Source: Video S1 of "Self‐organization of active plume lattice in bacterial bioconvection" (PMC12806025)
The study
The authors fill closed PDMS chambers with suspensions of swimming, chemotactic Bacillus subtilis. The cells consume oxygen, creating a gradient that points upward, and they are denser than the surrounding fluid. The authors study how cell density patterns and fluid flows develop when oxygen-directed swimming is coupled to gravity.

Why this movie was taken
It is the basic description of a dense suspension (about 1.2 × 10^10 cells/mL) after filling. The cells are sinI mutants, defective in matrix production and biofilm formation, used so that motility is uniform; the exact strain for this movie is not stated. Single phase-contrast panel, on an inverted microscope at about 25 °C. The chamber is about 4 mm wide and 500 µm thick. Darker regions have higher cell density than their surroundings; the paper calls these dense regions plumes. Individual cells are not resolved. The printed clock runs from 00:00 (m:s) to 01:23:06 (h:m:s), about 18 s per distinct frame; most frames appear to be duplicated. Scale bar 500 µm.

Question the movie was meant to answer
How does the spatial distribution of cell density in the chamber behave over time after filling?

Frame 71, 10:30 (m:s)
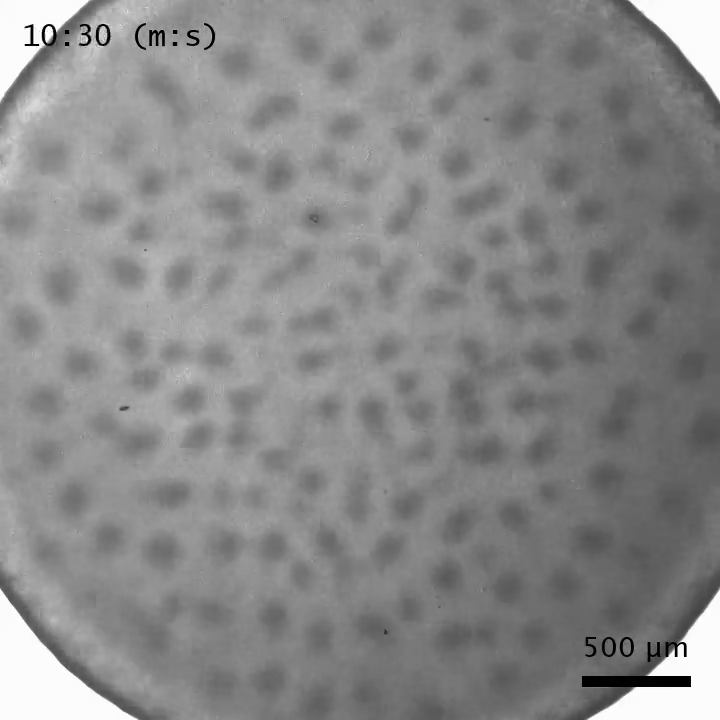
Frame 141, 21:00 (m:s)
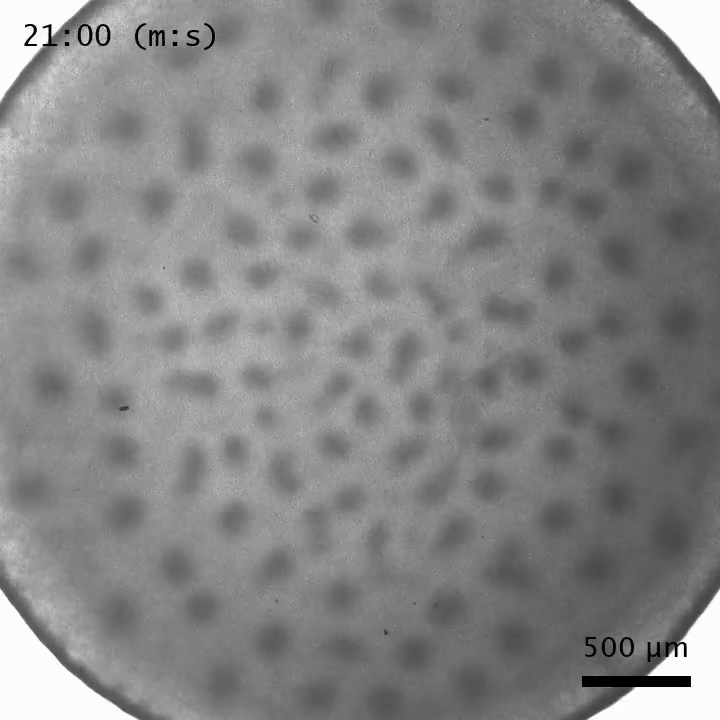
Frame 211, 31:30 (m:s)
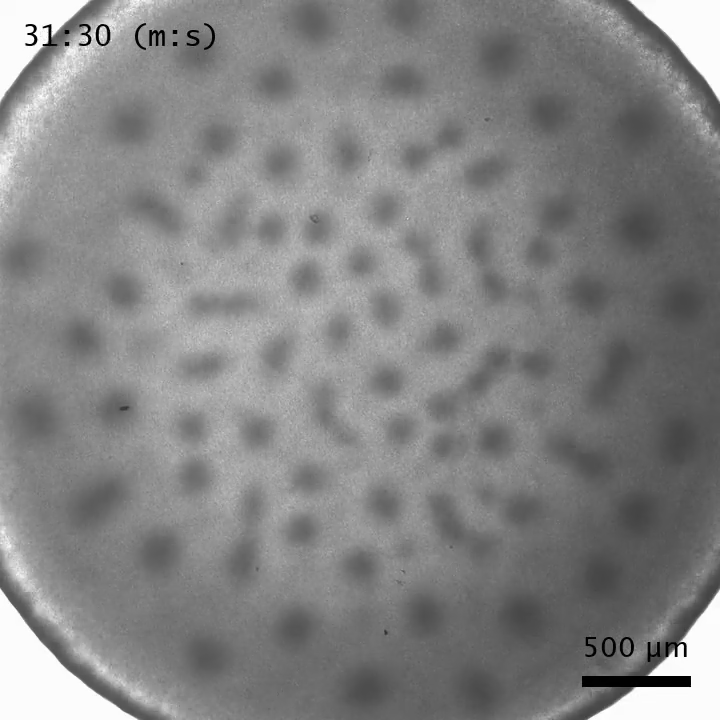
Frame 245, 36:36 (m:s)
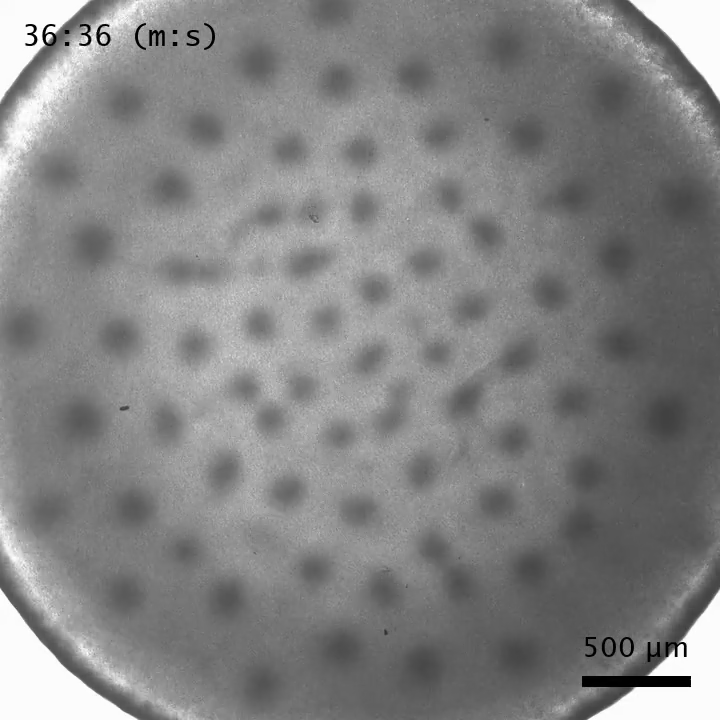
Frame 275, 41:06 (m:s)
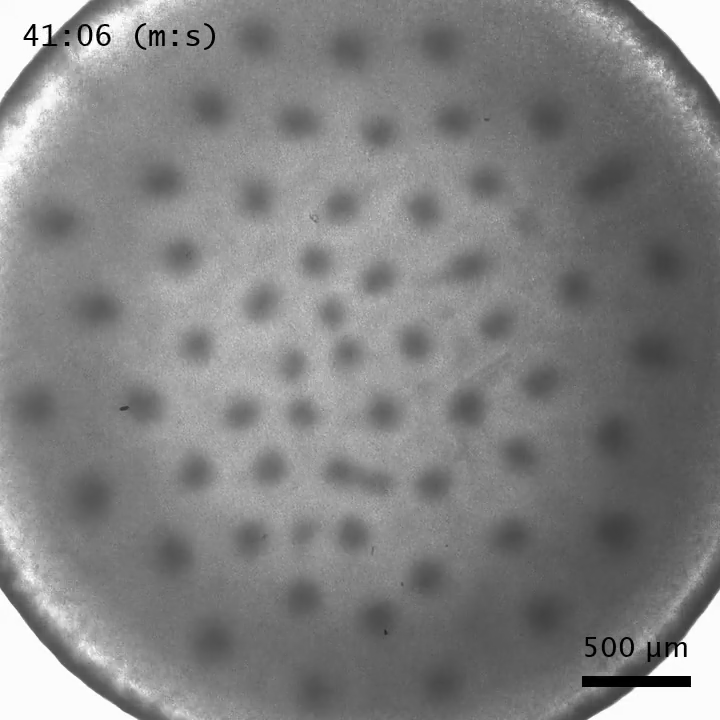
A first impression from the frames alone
Outer dense bars and merging pairs mostly point along the chamber radius. Seen: elongated plumes in the outer zone are not randomly oriented. Bands run inward from the wall at 02:14. At 28:21–31:30 outer bars on the left, lower left, lower right and right mostly point toward the centre, and the long outer bars at 40:21, 56:51 and 01:01:12 do so too. There are exceptions, such as a nearly tangential bar at 33:09 and another at 31:30. Established: in sheared or slowly moving convecting layers, rolls can line up with the imposed flow. Inference: a slow rim-to-centre circulation or a radial oxygen gradient may stretch descending sheets and set which neighbours merge, so the chamber would not be a set of equivalent columns. Such a flow would also link the later outward movement of columns to coarsening. The notes mention inward bands only at the start.

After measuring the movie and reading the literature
Rim columns drift inward, briefly align, then reverse
In one movie, dense columns of swimming bacteria near the edge of a round chamber form bars pointing at the centre mainly in the first two to three minutes (18 of 27 bars), while the edge pattern drifts inward; the later bias is weak, merging neighbours show none, and the drift turns outward after about 25 minutes.

Bacteria that swim up toward oxygen make the top of the suspension heavy, and it sinks in dense columns. The first reader proposed that, near the rim, elongated columns and merging pairs point along the radius through most of the movie, and that a slow radial flow may cause it.

Over the whole stated range this fails: 217 outer bars after the second minute average to random. The strong part is brief. In the first 2 min 15 s, about 18 of 27 outer bars lie within 30 degrees of the radius, and a measure that needs no segmentation agrees, peaking near one minute and fading by about five. From about 3 to 21 minutes the bias is absent, even slightly tangential. Around 26-31 minutes a weak radial bias returns, on few events and in windows chosen after looking. Merging neighbours are not preferentially radial; between 9 and 21 minutes they are more often side by side around the rim. A radial flow therefore does not visibly select merging partners.

Checking the proposed flow revealed something clearer. The outer pattern moves inward at roughly 100-200 um per minute at first, in 8 of 8 octants, slows to rest at about 21-26 minutes, then moves outward at about 25 um per minute, again in 8 of 8. Kymographs show the trend and a synthetic contraction was recovered. This is one chamber, and what is seen is movement of the pattern, not of the fluid.

Cause is untested. Alignment coincides with the fastest drift but ends well before the drift does, and after frame 30 the two do not correlate significantly, so a shear explanation needs a threshold. A sealed chamber cannot carry fluid inward at every depth, so the drift must be a counterflow or movement of the pattern itself. Shear does draw convection rolls out along the flow in thermal simulations. Oxygen through the side wall could drive a rim circulation; in the dilute movie columns appear first beside the wall. Optical smear is too small.

The paper says plumes migrated randomly. Its Fig. 4C pictures inward-pointing rim bars in both denser chambers, without comment. Those chambers are called stabilised, which favours a wall contribution. Fig. 3, local flow around selected plumes, was read only through its caption. The orientation is a new case of a known kind. The reversing drift was not found in papers I could reach, but it rests on one movie, and older open-dish work was unread.

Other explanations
1. Static wall effect: rolls meet a side wall end-on. For: alignment is rim-confined; Fig. 4C pictures rim spokes in stabilised chambers (2 of 2 dense stills). Against: here the wall persists while alignment vanishes by about 5 min. Probability 0.3.

2. Pattern drift without matching fluid flow (births at the rim, rim-to-core spacing difference). For: only the pattern is imaged. Against: nothing decisive. Probability that the drift is mostly this: 0.35.

3. Residual disturbance from filling and lid placement. For: strongest at the first frames. Against: momentum in a 500 um layer decays in about a second (inference), whereas drift fades over 20 min; PDMS relaxation or thermal convection could last longer, but would not obviously reverse. Probability 0.15.

4. Optical smear of tall columns off axis. Against: compact plumes at r<1450 um have mean log radial/tangential ratio between -0.024 and 0.012. At 1450-1700 um it rises to 0.06-0.07 after frame 276, a small radial stretch near the wall halo. Probability for the early bars <0.05.

5. Neighbour geometry alone. Against: outer neighbours are slightly tangential, S about -0.1.

6. Chance and selection of stills: 0.4 for the late bars (frames 141-412); unlikely for frames 1-15.

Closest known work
Nearest: PMC12806025 (opened; source). Same movie; reports migration, merging and coarsening, and pictures rim spokes in Fig. 4C. Left as new: direction of the rim drift, its reversal, and the brief timing of alignment; the paper calls migration random.
PMC7405937 (opened, passages): wall shear elongates thermal convection rolls into streamwise streaks; same principle, but turbulent, thermal and imposed planar shear.
PMC12541401 (opened, passages): confined E. coli droplets with rim oxygen supply show radial oxygen gradients and opposed inward and outward cell streams; thin gap, no plume lattice.
PMC13014229 (opened, passages): light-gathered algae form axisymmetric rolls and a movable plume; light-driven, no lattice.
PMC10063821 and PMC7419309: search results only, not opened. PMC11754595: could not be opened. Older open-dish B. subtilis papers (refs 14, 15 of the source) were not read, so novelty is bounded by that.

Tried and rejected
First segmentation without edge rules gave a false tangential signal at r>1300 um (S=-0.6 to -0.8 late) from the wall halo; removed with edge and contrast filters. The gradient measure at 1450-1750 um turns to -0.1 to -0.3 from frame 206 on and was rejected as halo. Radial merging axes: tested, not found. Perspective smear: tested, not enough. Alignment following drift speed after frame 30: not significant. Frame duplication: no identical consecutive frames and motion in each early consecutive pair tested. Analysis a check returned nothing and was rerun in parts.

